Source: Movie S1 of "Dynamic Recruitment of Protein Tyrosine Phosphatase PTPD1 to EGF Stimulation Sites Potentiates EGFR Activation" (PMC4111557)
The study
The authors follow where the protein tyrosine phosphatase PTPD1 is in living human breast cancer-derived cells, and test its relation to the EGF receptor (EGFR) and EGF signalling.

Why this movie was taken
It tracks PTPD1, EGFR and the ligand EGF together in the same live cells, before and during EGF stimulation. The cells are serum-starved MCF7 cells carrying EGFR-GFP (stable line MCF7-EG; the caption's "EGFR-EG" is probably a slip for this) and transfected with PTPD1-mCherry. EGF labelled with Alexa 647 (500 ng/ml) is added to the chamber during filming; the time of addition is not given. Single merged panel, one confocal section, one frame every 30 s; some frames in the file are repeats. Colours are not stated in the movie caption; from the text and frames, green is EGFR-GFP, red PTPD1-mCherry and blue EGF-A647. Not every cell need express PTPD1-mCherry. No clock or scale bar is visible in the frames shown.

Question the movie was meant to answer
Where are PTPD1, EGFR and EGF in the cell before and after EGF is added, and does their distribution change over time?

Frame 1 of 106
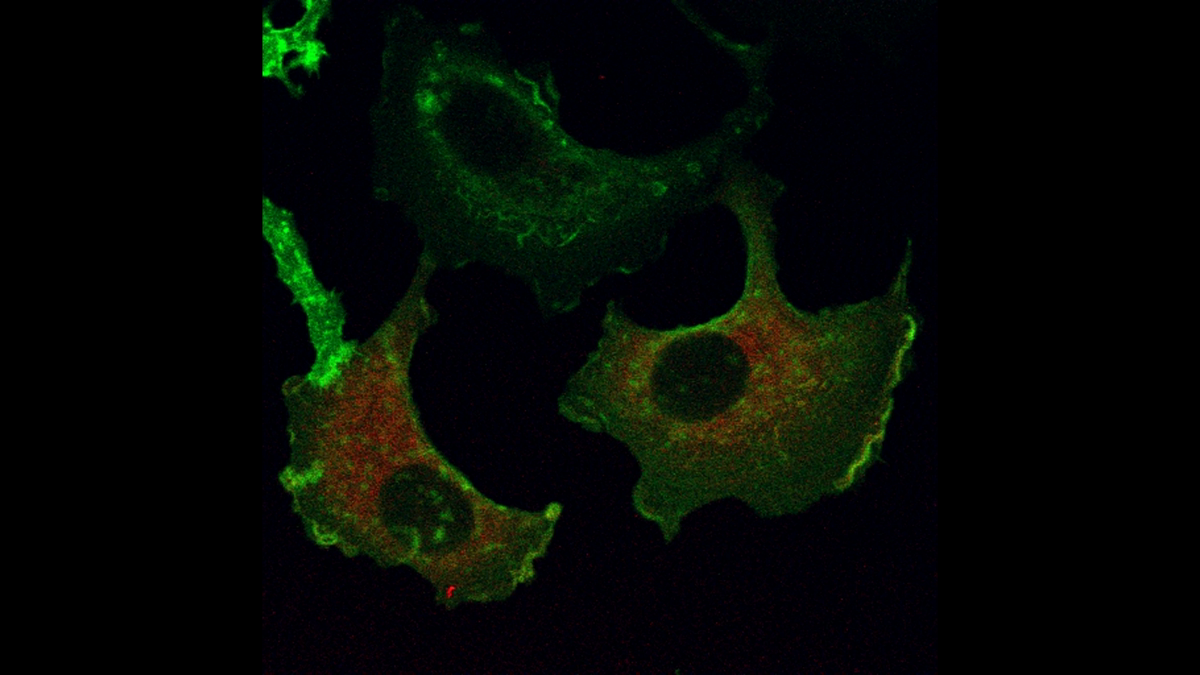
EGFR sits in the plasma membrane as a receptor tyrosine kinase that stays mostly inactive until EGF binds. Binding drives receptor pairing and tyrosine phosphorylation, and ligand-bound receptors are then usually internalised into endosomes, where they can keep signalling before being recycled or degraded. Phosphatases shape that signal. PTPD1 is a cytosolic one with a FERM domain, a module that typically links proteins to membrane and cortical actin, and in other work it associates with Src and supports EGF signalling. The experiment asks whether EGF changes where PTPD1 and the receptor reside.

The starved cells appear unstimulated, with no detectable EGF-A647 on their surfaces or inside them. EGFR-GFP marks cell borders and ruffles, plus internal puncta and perinuclear membranes that probably include newly made and constitutively cycling receptor. Two cells clearly express PTPD1-mCherry; it fills their cytoplasm, is densest around the nucleus and is largely excluded from it. Some PTPD1 already overlaps EGFR along the ruffled edge of one of them, so edge enrichment does not require added EGF, although folded membrane concentrates any signal there. Neighbours with EGFR but little or no PTPD1-mCherry, including a much brighter one, offer a comparison for receptor behaviour without the tagged phosphatase.

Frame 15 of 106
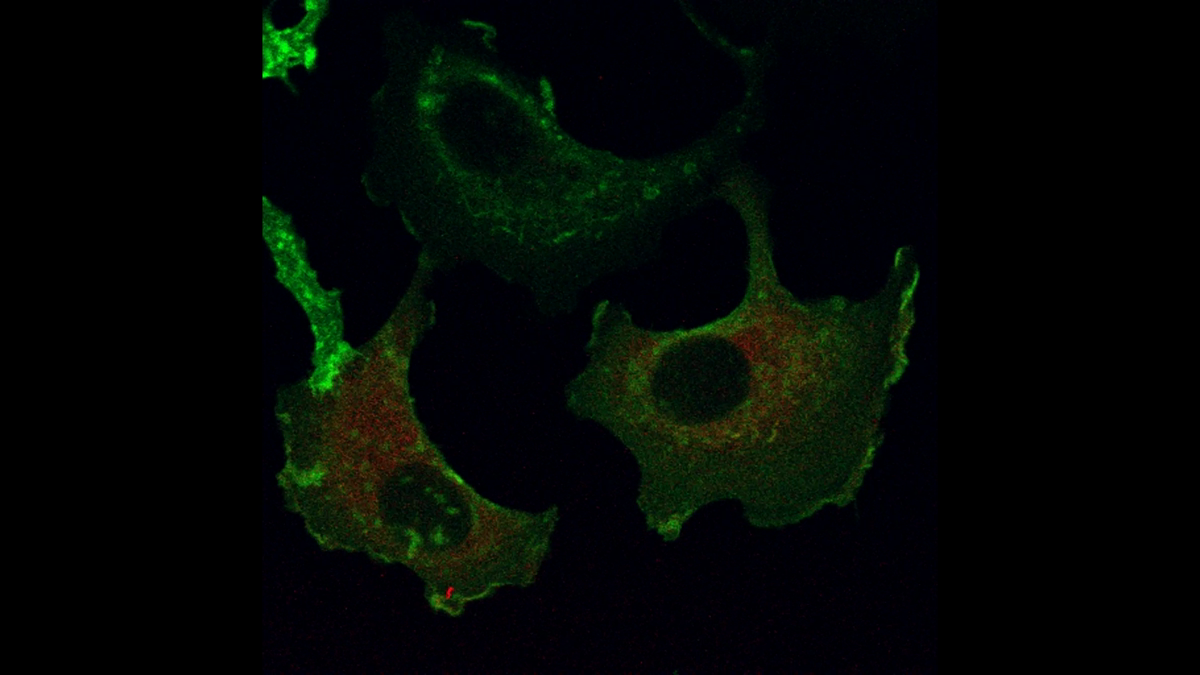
The cells are still in their basal state, with no EGF-A647 detectable on their surfaces or inside them, yet their margins stay active. EGFR-rich ruffles dissolve and re-form within about 2.5 min: the right-hand PTPD1-expressing cell loses its long continuous edge band and now ruffles mostly toward its upper tip, while the other lets its corner folds fade and raises a new one along its lower margin. The neighbour without obvious PTPD1-mCherry also builds fresh ruffles, so neither added EGF nor the tagged phosphatase is needed. Basal Rac and Arp2/3-driven actin assembly probably powers this.

PTPD1 overlaps EGFR in some of these folds as they shift, consistent with cortical association, though stacked membrane and trapped cytoplasm could contribute. Most PTPD1 remains cytoplasmic and perinuclear. Its signal dims by about a quarter around the right cell's nucleus and by a similar share in the lamella, EGFR dims with it, and both begin to recover by frame 15. Focus drift or changing detection therefore fits better than bleaching or relocation. Internal EGFR compartments rearrange slightly, without a clear wave of internalisation, giving a restless baseline for judging any EGF response.

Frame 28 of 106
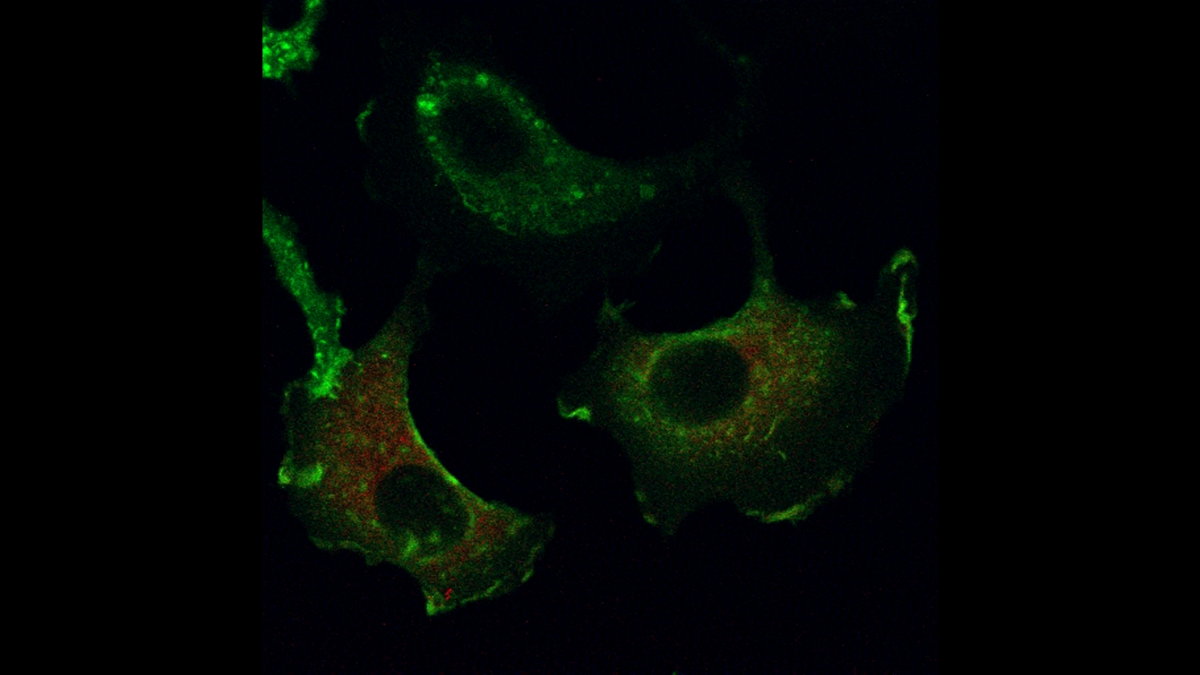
The cells still look unstimulated, with no EGF-A647 on their membranes or in vesicles, and they keep ruffling. The right-hand PTPD1-expressing cell raises and loses an EGFR-rich fold at its upper left corner, then builds others at its left tip and lower margin; the cell without obvious PTPD1-mCherry raises one along its left border. By frame 22 the perinuclear PTPD1 signal is back near its starting level, so its earlier dimming was not loss or bleaching of the protein.

Late in the interval, in a single 30 s step, the flat lamellae of all the cells fade together while their outer folds stay bright; the right cell's lamella loses about two thirds of its EGFR signal. Simultaneous retraction is unlikely; the confocal section probably moved higher, leaving thin lamellae below it and catching upright ruffles. The sharper EGFR puncta in the cells lacking obvious PTPD1-mCherry therefore cannot be read as new endocytosis. PTPD1 still fills the perinuclear cytoplasm and overlaps EGFR in several tall folds, consistent with cortical association before detectable ligand binding, though membrane folding could still exaggerate it.

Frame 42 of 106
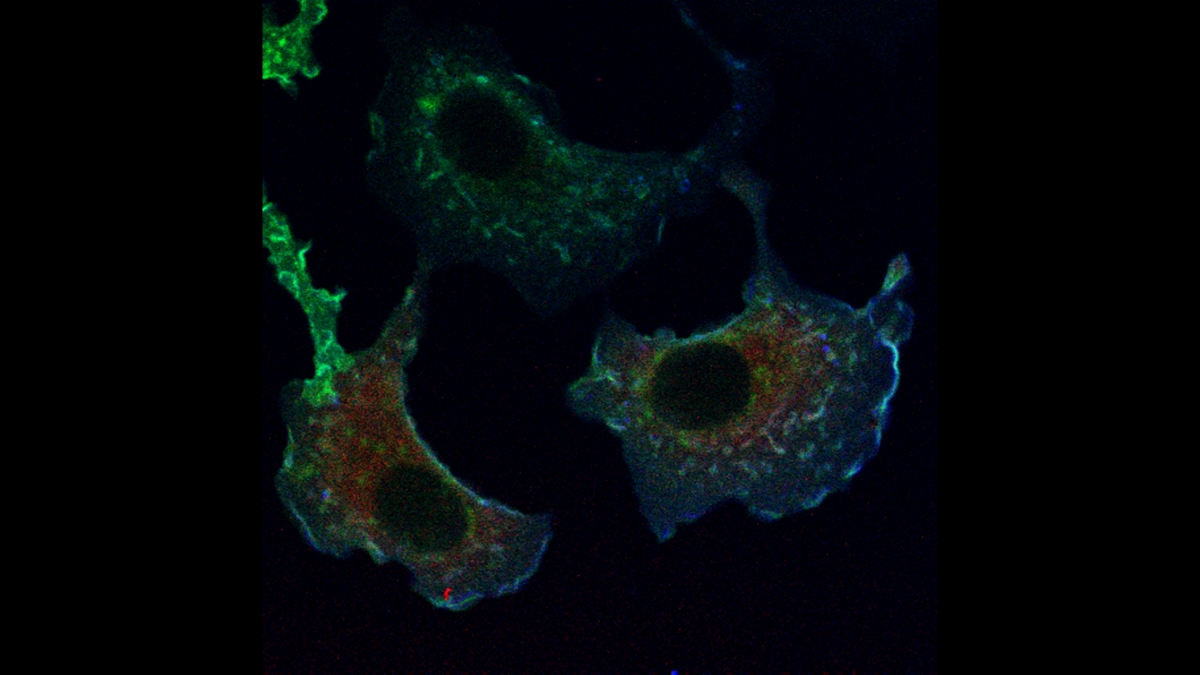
EGF has now reached the cells and is binding their surface receptors. EGF-A647 appears between one 30 s image and the next, at frame 39 and about 6 min into the recording, on every main cell at once and faintly in the fluid between them. Cell signal at least doubles over the following 30 s, a rise that combines ligand mixing with binding. The right-hand cell leads: by frame 42 it carries clearly more EGF per EGFR than its neighbours, perhaps because ligand reaches it first. At 500 ng/ml EGF should eventually saturate most surface EGFR, and all the main cells label, with or without obvious PTPD1-mCherry.

Short, curved EGF- and EGFR-positive structures multiply across the lamellae as the margins sharpen. A few wisps predate EGF and label almost at once, so they are probably surface folds or open invaginations. The rest fit EGF-driven actin remodelling through Rac, though the section also seems to have moved lower, exposing more of them. Some small EGF puncta may be early endosomes or surface clusters. Perinuclear EGFR stays largely EGF-free, as expected of an internal pool; in other work unliganded EGFR recycles through perinuclear membranes (PMC4716840).

PTPD1 remains mostly cytoplasmic, but it also outlines edge folds and, by frame 42, stands out on several curved EGF- and EGFR-positive structures beside the right cell's nucleus. This may be an early cortical recruitment, although folds traced PTPD1 before EGF too.

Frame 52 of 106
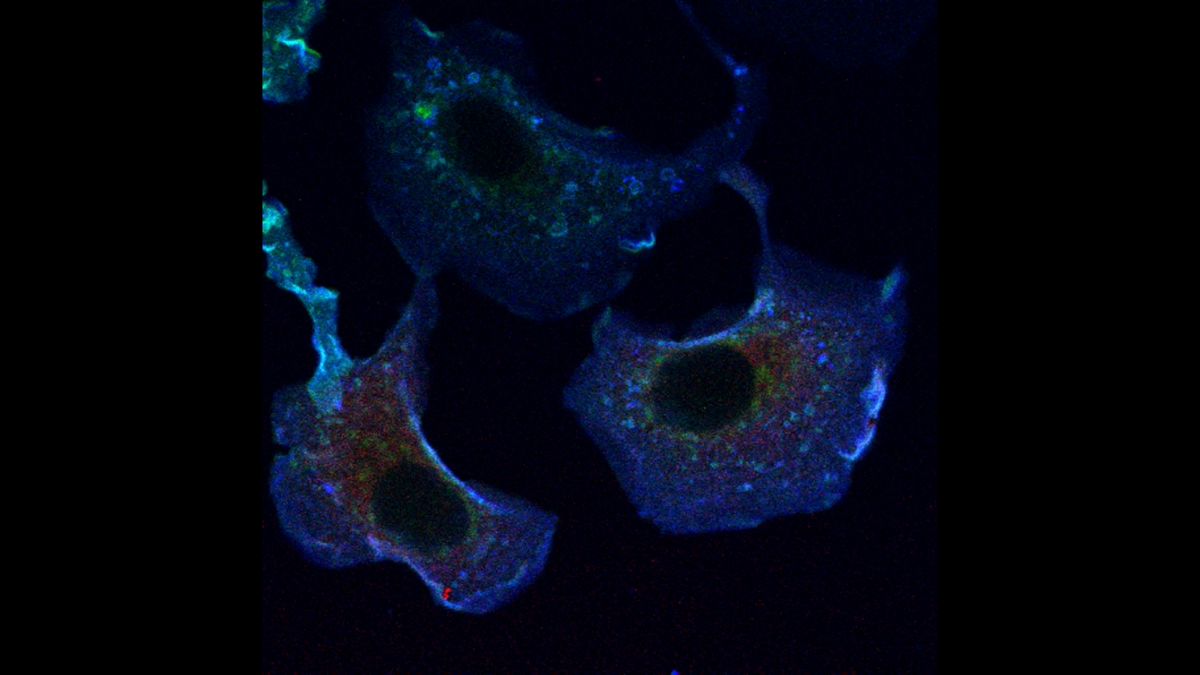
Receptor occupancy keeps climbing, and the cells respond by spreading and taking EGF inside. EGF-A647 rises relative to EGFR-GFP on every cell, so focus alone cannot explain it, and the fluid between cells brightens as well, so binding is still paced partly by ligand arrival. The right-hand cell stays ahead, near 70% of its eventual EGF signal by frame 52; the left cell, the upper cell and the brightest EGFR neighbour climb together to about 60%, so high receptor number does not visibly delay labelling.

Both PTPD1-expressing cells and the upper neighbour push out their lower margins, filling concave stretches with smooth, flat lamella. This fits EGF-driven Rac and Arp2/3 actin assembly, although a lower section could exaggerate it. Meanwhile the curved wisps give way to EGFR- and EGF-positive puncta and small rings, clearest in the upper cell. At least two of its rings already carried EGFR before EGF and now gain EGF on their rims, so they were probably open to the surface or fused with incoming vesicles; others may be newly closed macropinosomes. Perinuclear EGFR stays largely EGF-poor.

PTPD1 gathers in the right-hand cell's broad edge fold with EGF and EGFR, becoming about 1.4 times brighter there than beside the nucleus. A comparable fold in the upper cell, without tagged PTPD1, shows almost no mCherry-channel signal, so this is not bleed-through, though stacked membrane could still contribute. PTPD1 also rises in the flat lamella while it falls around the nucleus, suggesting an outward shift, or a thinner cell. The curved internal structures lose their PTPD1 by frame 49, and the rings show no obvious enrichment.

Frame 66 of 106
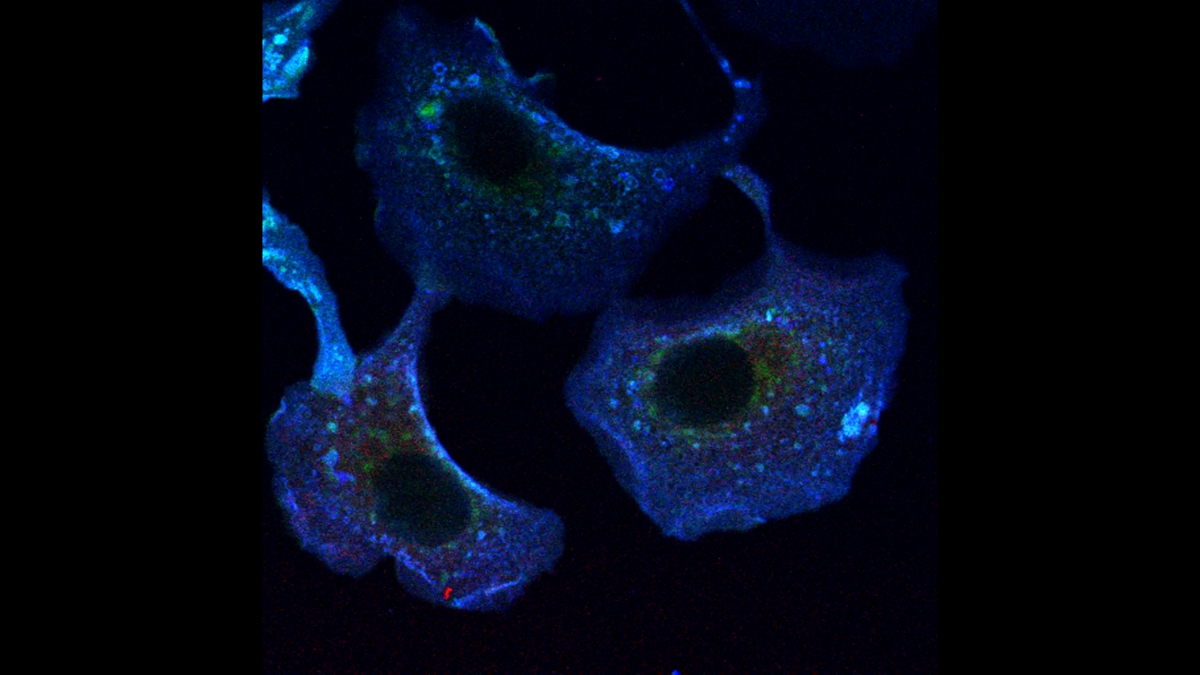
The cells are consolidating EGF uptake while their lamellae keep advancing. In the right-hand PTPD1-expressing cell, the long edge fold curls back and within about a minute condenses into an EGF- and EGFR-rich clump just inside the margin. Peripheral ruffles in other cells form macropinosomes by folding back this way (PMC4689489), so this is probably ruffle collapse with macropinosome formation, although the clump could still be folded surface membrane. The upper neighbour does the same with a fold on its lower margin, so the conversion does not need tagged phosphatase. The right cell spreads flat lamella beyond its concave upper edge, and the left cell's lobes fill a side notch, consistent with continuing Rac-driven actin assembly; since EGF appeared the left cell's footprint has grown by about a tenth and the right's by about half that.

PTPD1 is strongest in the collapsing fold and remains patchily enriched in the young clump until about frame 63. It then drops within the next 30 s while EGF and EGFR stay bright, as if PTPD1 leaves when the membrane condenses or is taken inside. EGF- and EGFR-positive puncta become more conspicuous in both PTPD1 cells, fitting endosome formation and cargo accumulation. All the cells, including the very bright neighbour, approach their EGF plateau together. Perinuclear EGFR remains largely EGF-poor.

PTPD1's perinuclear signal weakens while its signal in the left cell's spreading lobe rises. Bleaching alone cannot raise the lobe, so PTPD1 is either redistributing or filling thicker cytoplasm.

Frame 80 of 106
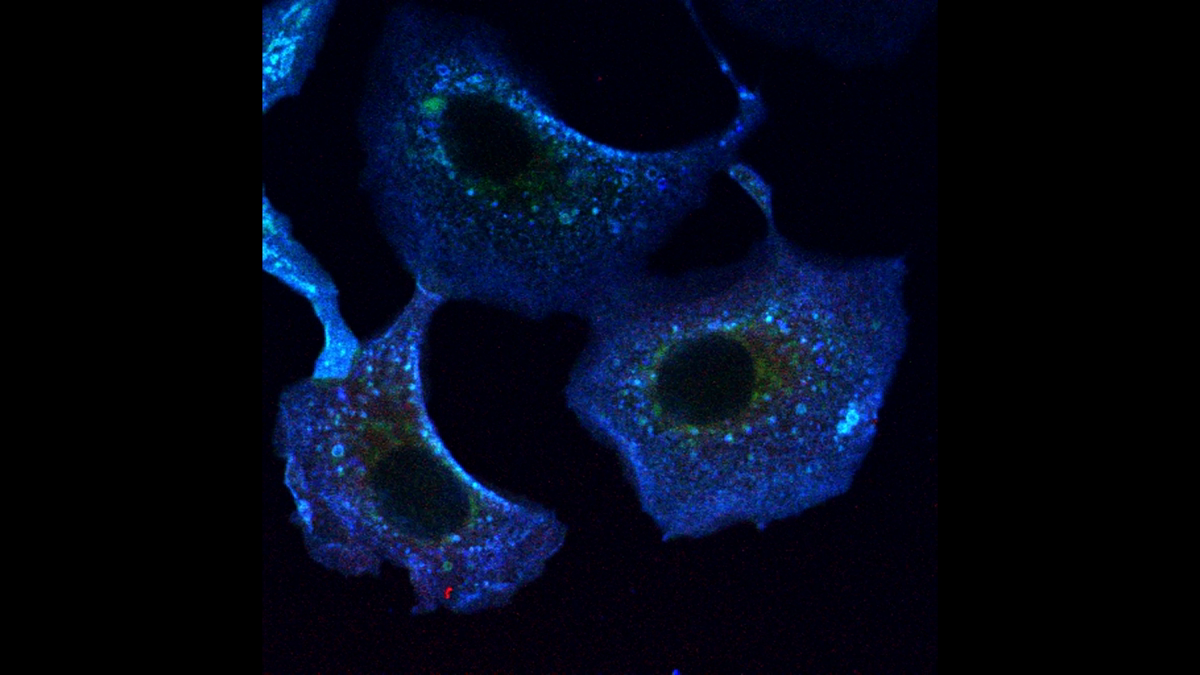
Internalised EGF and EGFR are maturing into discrete, rounded endosomes. In the left PTPD1-expressing cell, an irregular EGF- and EGFR-positive patch beside the nucleus resolves by frame 71 into a ring that persists. This fits a macropinosome rounding up, with labelled receptor on its limiting membrane. Strong puncta also multiply in that cell, by roughly half. In the right cell, the marginal clump shrinks toward a compact cluster, strengthening the case for internalised membrane. The upper cell's condensed fold breaks up into smaller spots, while its vesicles keep about the same spread around the nucleus, so maturation does not require tagged PTPD1 and no net inward transport is evident.

Spreading is peaking. The upper and right cells broaden their lamellar contact, but the footprints of the two PTPD1 cells stop growing and begin to shrink slightly; the left cell's outer edge folds inward and becomes ragged, and its lobes remain separated by a notch.

PTPD1 persists around the nucleus and gathers once more at an edge: between frames 70 and 76 it forms a patch at and just behind the left cell's folding margin, nearly twice as bright as the perinuclear cytoplasm, and it fades by frame 80 while EGF and EGFR there stay bright. This repeats the right cell's sequence, though trapped cytoplasm could add to it. PTPD1 is not evidently enriched on the rings; dim mCherry could hide weak recruitment.

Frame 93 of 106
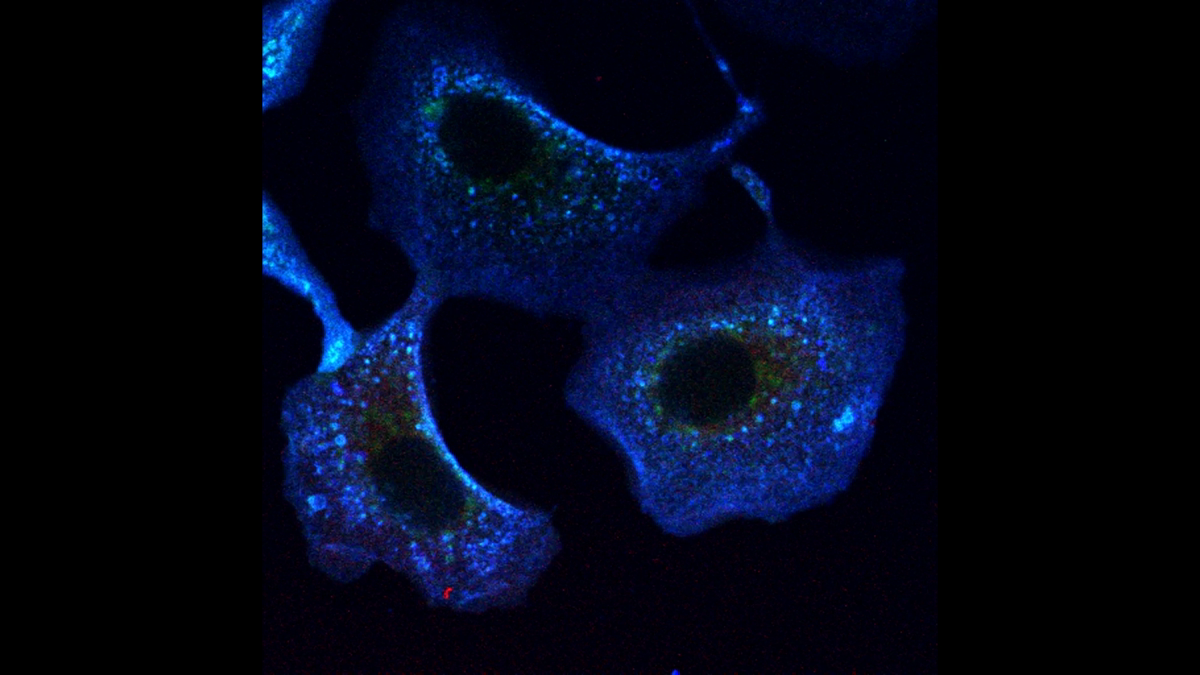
The left PTPD1-expressing cell converts its folded outer edge into another probable internal compartment, supporting continued macropinocytosis 6 to 8 min after EGF arrived. Between frames 84 and 89, one 30 s step, the ragged fold flattens into a smooth margin, and its EGF- and EGFR-rich knot stays just inside, moving inward and opening by frame 93 into a small ring. Closure itself is not resolved, so a surface pocket remains possible. The older ring beside the nucleus shrinks and its centre fills in, consistent with a macropinosome losing fluid and concentrating membrane and cargo. EGF-positive puncta stay crowded in the cell's lower lobe.

The right cell's marginal clump compacts but barely moves inward, while its lower margin smooths out; spreading has stalled and its footprint retracts by a few per cent. The upper cell keeps its perinuclear vesicles, so vesicle persistence does not need tagged PTPD1. EGF signal on all the cells has levelled off.

PTPD1 remains faintly perinuclear and in the left cell's lobes, without visible enrichment on the new ring or the puncta, although the same margin carried PTPD1 while it was folding. Any association with ligand-bound receptor therefore looks brief and limited to edge folds, rather than lasting on the compartments they leave behind, though dim mCherry prevents excluding it.

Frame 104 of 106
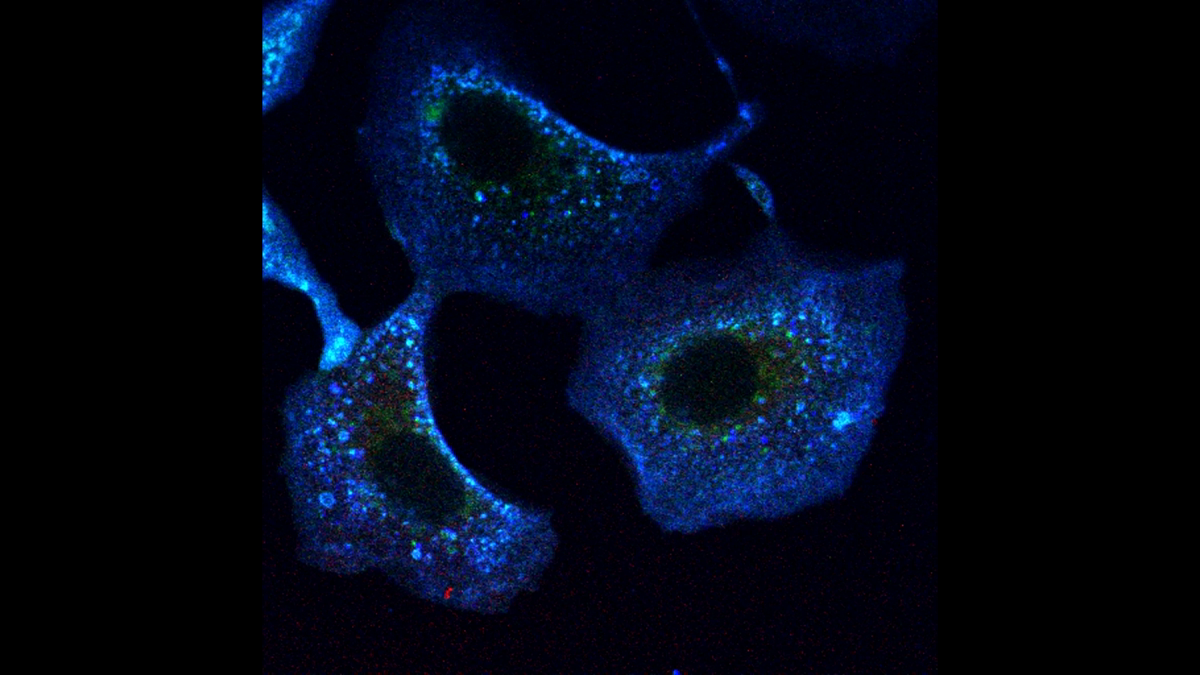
The left PTPD1-expressing cell rounds up its newest compartment and separates it from the surface. By frame 97 the angular ring beside the outer margin is round, and by frame 104 it lies slightly deeper, having moved inward. This favours a sealed macropinosome over the surface pocket allowed earlier. Lamella also fills much of the notch between the lobes, so local spreading continues, probably through Rac-driven actin assembly.

EGF- and EGFR-positive patches in this cell separate into more distinct puncta. Puncta become slightly more numerous and sharper in the upper and right cells too, which fits continued endosome formation and sorting more than net fusion, although a small focus change could sharpen them. The right cell's compact clump stays near its edge. EGF remains plentiful on or near cell surfaces, so uptake is incomplete, and perinuclear EGFR is still largely EGF-poor.

PTPD1 stays faintly perinuclear and cytoplasmic, with no visible enrichment on the rounded ring or puncta. Scattered mCherry-channel specks at frame 104 also occur outside cells, so they are noise rather than recruitment.

